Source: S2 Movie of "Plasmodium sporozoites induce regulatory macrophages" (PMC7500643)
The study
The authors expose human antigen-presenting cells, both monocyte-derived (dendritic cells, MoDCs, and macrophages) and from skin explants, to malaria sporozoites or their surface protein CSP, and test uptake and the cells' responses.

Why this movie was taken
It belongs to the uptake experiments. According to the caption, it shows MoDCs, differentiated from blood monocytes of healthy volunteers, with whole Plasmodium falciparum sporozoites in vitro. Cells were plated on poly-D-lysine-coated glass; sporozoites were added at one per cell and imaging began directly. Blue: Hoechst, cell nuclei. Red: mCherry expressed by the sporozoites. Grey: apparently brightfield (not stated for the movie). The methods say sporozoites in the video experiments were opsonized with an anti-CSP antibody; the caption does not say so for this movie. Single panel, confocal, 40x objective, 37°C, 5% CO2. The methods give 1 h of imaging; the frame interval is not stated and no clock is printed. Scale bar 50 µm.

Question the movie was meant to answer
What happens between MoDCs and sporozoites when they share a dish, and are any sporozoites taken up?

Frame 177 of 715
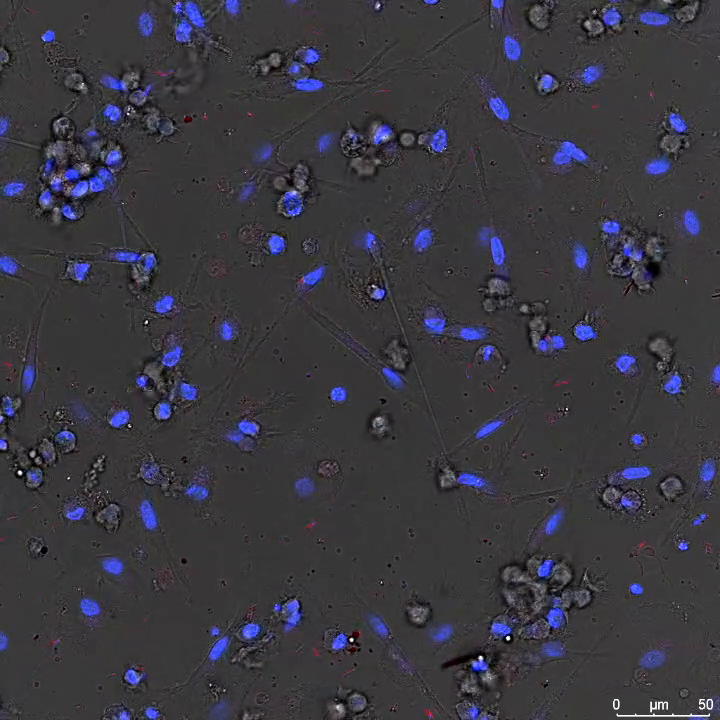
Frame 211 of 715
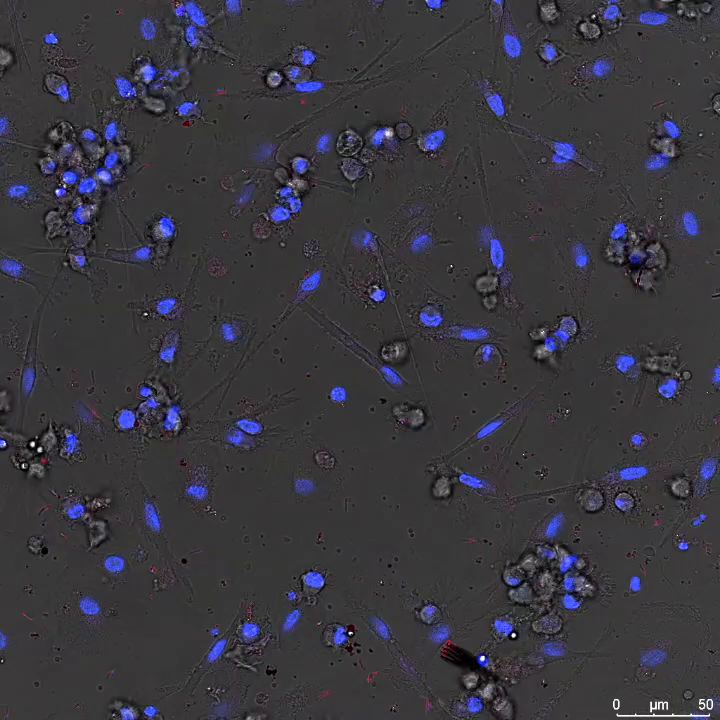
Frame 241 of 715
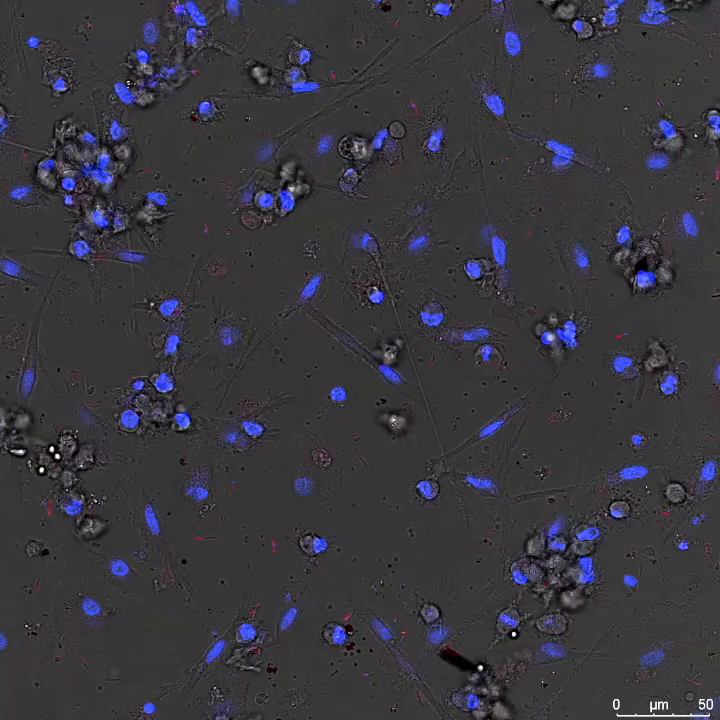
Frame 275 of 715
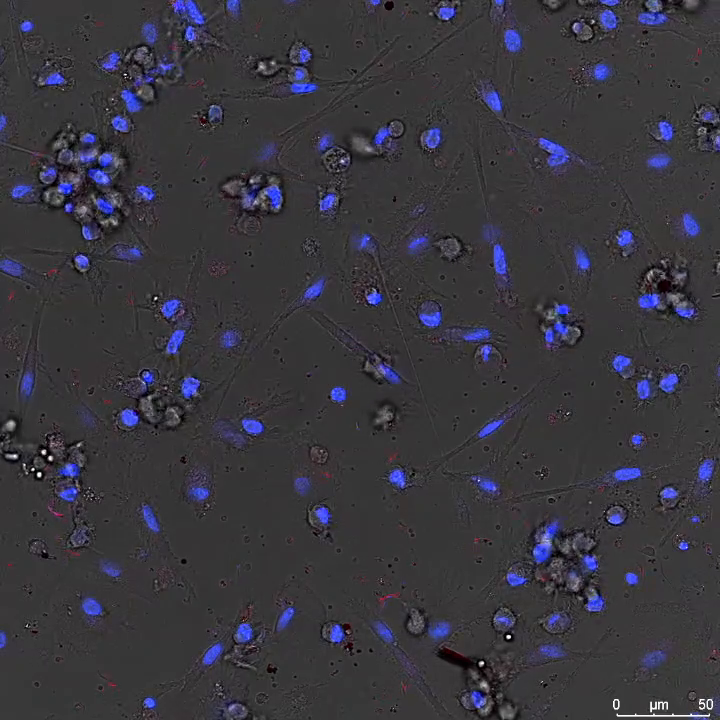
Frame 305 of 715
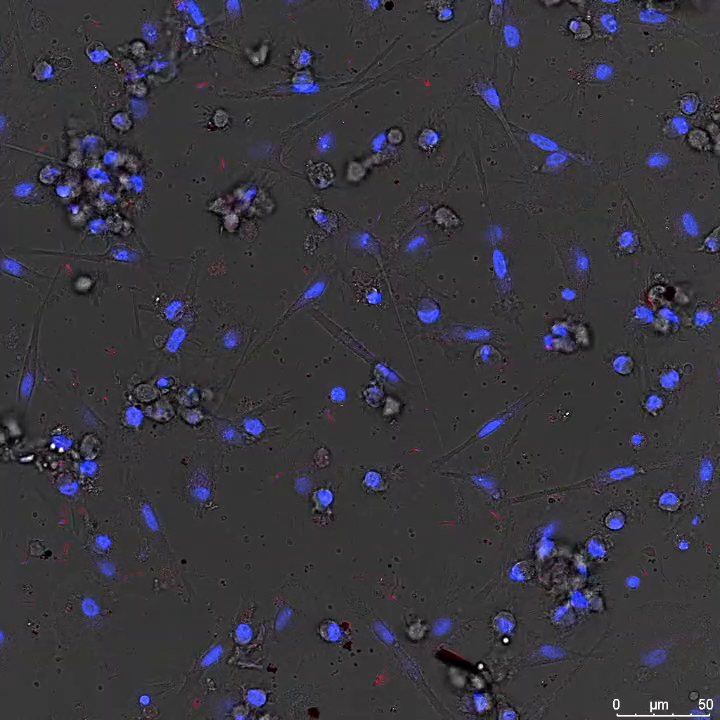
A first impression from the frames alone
The spindle cell's nucleus moves toward the parasite site, and the mCherry signal disappears as the cell bulges there. Seen in the frames: the parasite sits off the spindle nucleus until about frame 164. By frame 177 the nucleus abuts it, the mCherry then vanishes while that end of the cell rounds up, and the nucleus remains displaced from its original place afterwards. The lasting displacement adds to the notes' description. Inference: engulfment, active invasion, crushing or burial of the parasite, or coincidental cell migration could all explain it. Loss within about six frames is fast for digestion and acid quenching of mCherry is unlikely, so lysis or defocus must be weighed against uptake.

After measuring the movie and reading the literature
Parasite-red spot fades at a cell, then reappears
In one cell (1 of 1 event examined), a stretched cell and its nucleus moved onto a small red object, presumed a parasite, and the red faded, but a dark-red speck stayed at the cell's edge and a bright red spot later moved off from that place, so lasting uptake or destruction is not supported.

What cannot be settled comes first: the movie has no depth data and no membrane or outside-only stain, so whether the red object was inside, under or beside the cell is untested. Everything below concerns one cell and one event.

In a dish of dendritic-cell-culture cells and malaria sporozoites, a long spindle cell lies beside a red object about 3 µm wide. The object is not stationary; it shifts several micrometres between frames 1 and 85. From frame 141 to 181 the nucleus moves 6.1 µm almost straight toward it (cosine 0.99), rounds up (eccentricity 0.92 to 0.63), and spicules appear on that side. Red excess, 54-85 until frame 175, is 17 at 181. So the approach, bulging and fading are confirmed.

The red is not lost for good. Over 201-299 a dark-red speck sits at one place on the nuclear flank; minimum green there is 21-28, against 49 before frame 120 and over 311-341. At 289 it reddens, at 303 a bright spot lies 5-6 px away, and by 319 it has moved off, as red as before contact. Red appearing so close to a place with none in the previous 32 frames happened at 0.1-0.2% of control sites. This probably meets the reader's own refutation test, 'the same sporozoite is found leaving'.

Several results go against a simple story. Red is diffuse over 181-199 and nearly absent over 271-283, so identity is inferred. A looser test gives 32% chance return. Transient dark specks occur elsewhere (49 regions). The sharp step at 181 falls on a codec refresh frame, though fading starts earlier.

The lasting displacement carries little meaning: the nucleus later wandered further in another direction, and its maximum displacement ranks 10th of 38. Its aim is less ordinary: none of 15 comparable moves in this movie and 2 of 11 in the macrophage movie pointed so closely at a red spot. That test missed this event itself, so chance and response remain unresolved.

My reading is temporary contact or partial covering, then release (about 70%). Engulfment with expulsion, or traversal, is not excluded. A round cell later meets the object and shows red until about frame 363, again without depth.

The paper captions the movie as no interaction and reports 0.76% uptake; Fig 2C seems to include the cell, unmarked. Fig 1 and S1 Fig do not show it. Sporozoite entry and exit and pathogen expulsion are known. Interest is low.

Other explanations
1. Engulfment followed by expulsion, about 10%. For: spicules, rounding, accurate approach, red overlapping the cell edge at 177-179. Against: remnant at the nuclear flank, not shown inside.
2. Sporozoite entry and exit (traversal), about 5%. For: known behaviour. Against: object about 3 µm across, speck static about 90 frames, no gliding shape; sporozoites in the video experiments were opsonised.
3. Lysis, digestion or permanent uptake, with a second red object arriving by chance, about 10%. For: low-red gaps; 32% chance by the loose test. Against: 0.1-0.2% by the tight test; the dark speck left with the red.
4. Codec or display loss alone, about 5%. For: drop at refresh frame 181. Against: fading starts earlier; red does not generally fall at refreshes.
Nuclear movement, separately: coincidence or response to contact is unresolved. Size of movement is ordinary; direction is unusually exact, in one case.

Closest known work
Nearest: PMC8247013 (opened in passages), review: sporozoites enter and exit fibroblasts, endothelial and Kupffer cells, sometimes via transient vacuoles. Same: contact then departure. Differs: motile parasites and shown passage. Left as new here: only one unannotated contact-and-release in a dendritic-cell culture.
PMC7500643 (opened in passages): same movie; counts rare uptake, follows no single contact.
PMC2963283 (opened): P. berghei moving through liver cells wrapped in host membrane, then leaving.
PMC3430864 (opened in passages): Candida engulfed then expelled by living macrophages; engulfment shown there.
PMC11027264 (opened in passages): fixed-cell macrophage uptake.
PMC6313776, PMC6728024 (opened in passages): Kupffer cell and traversal background.
PMC5719076 (abstract only): phagosomes move to the nucleus.

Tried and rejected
Rejected: stage drift at the event frames; codec refresh as sole cause; size of nuclear displacement as unique; permanent loss of mCherry as the best reading. Not usable as proof: the loss-and-return count, and the approach test, which missed the known event. Searches found no direct match on nuclear movement to a particle or on single sporozoite-dendritic cell contacts.

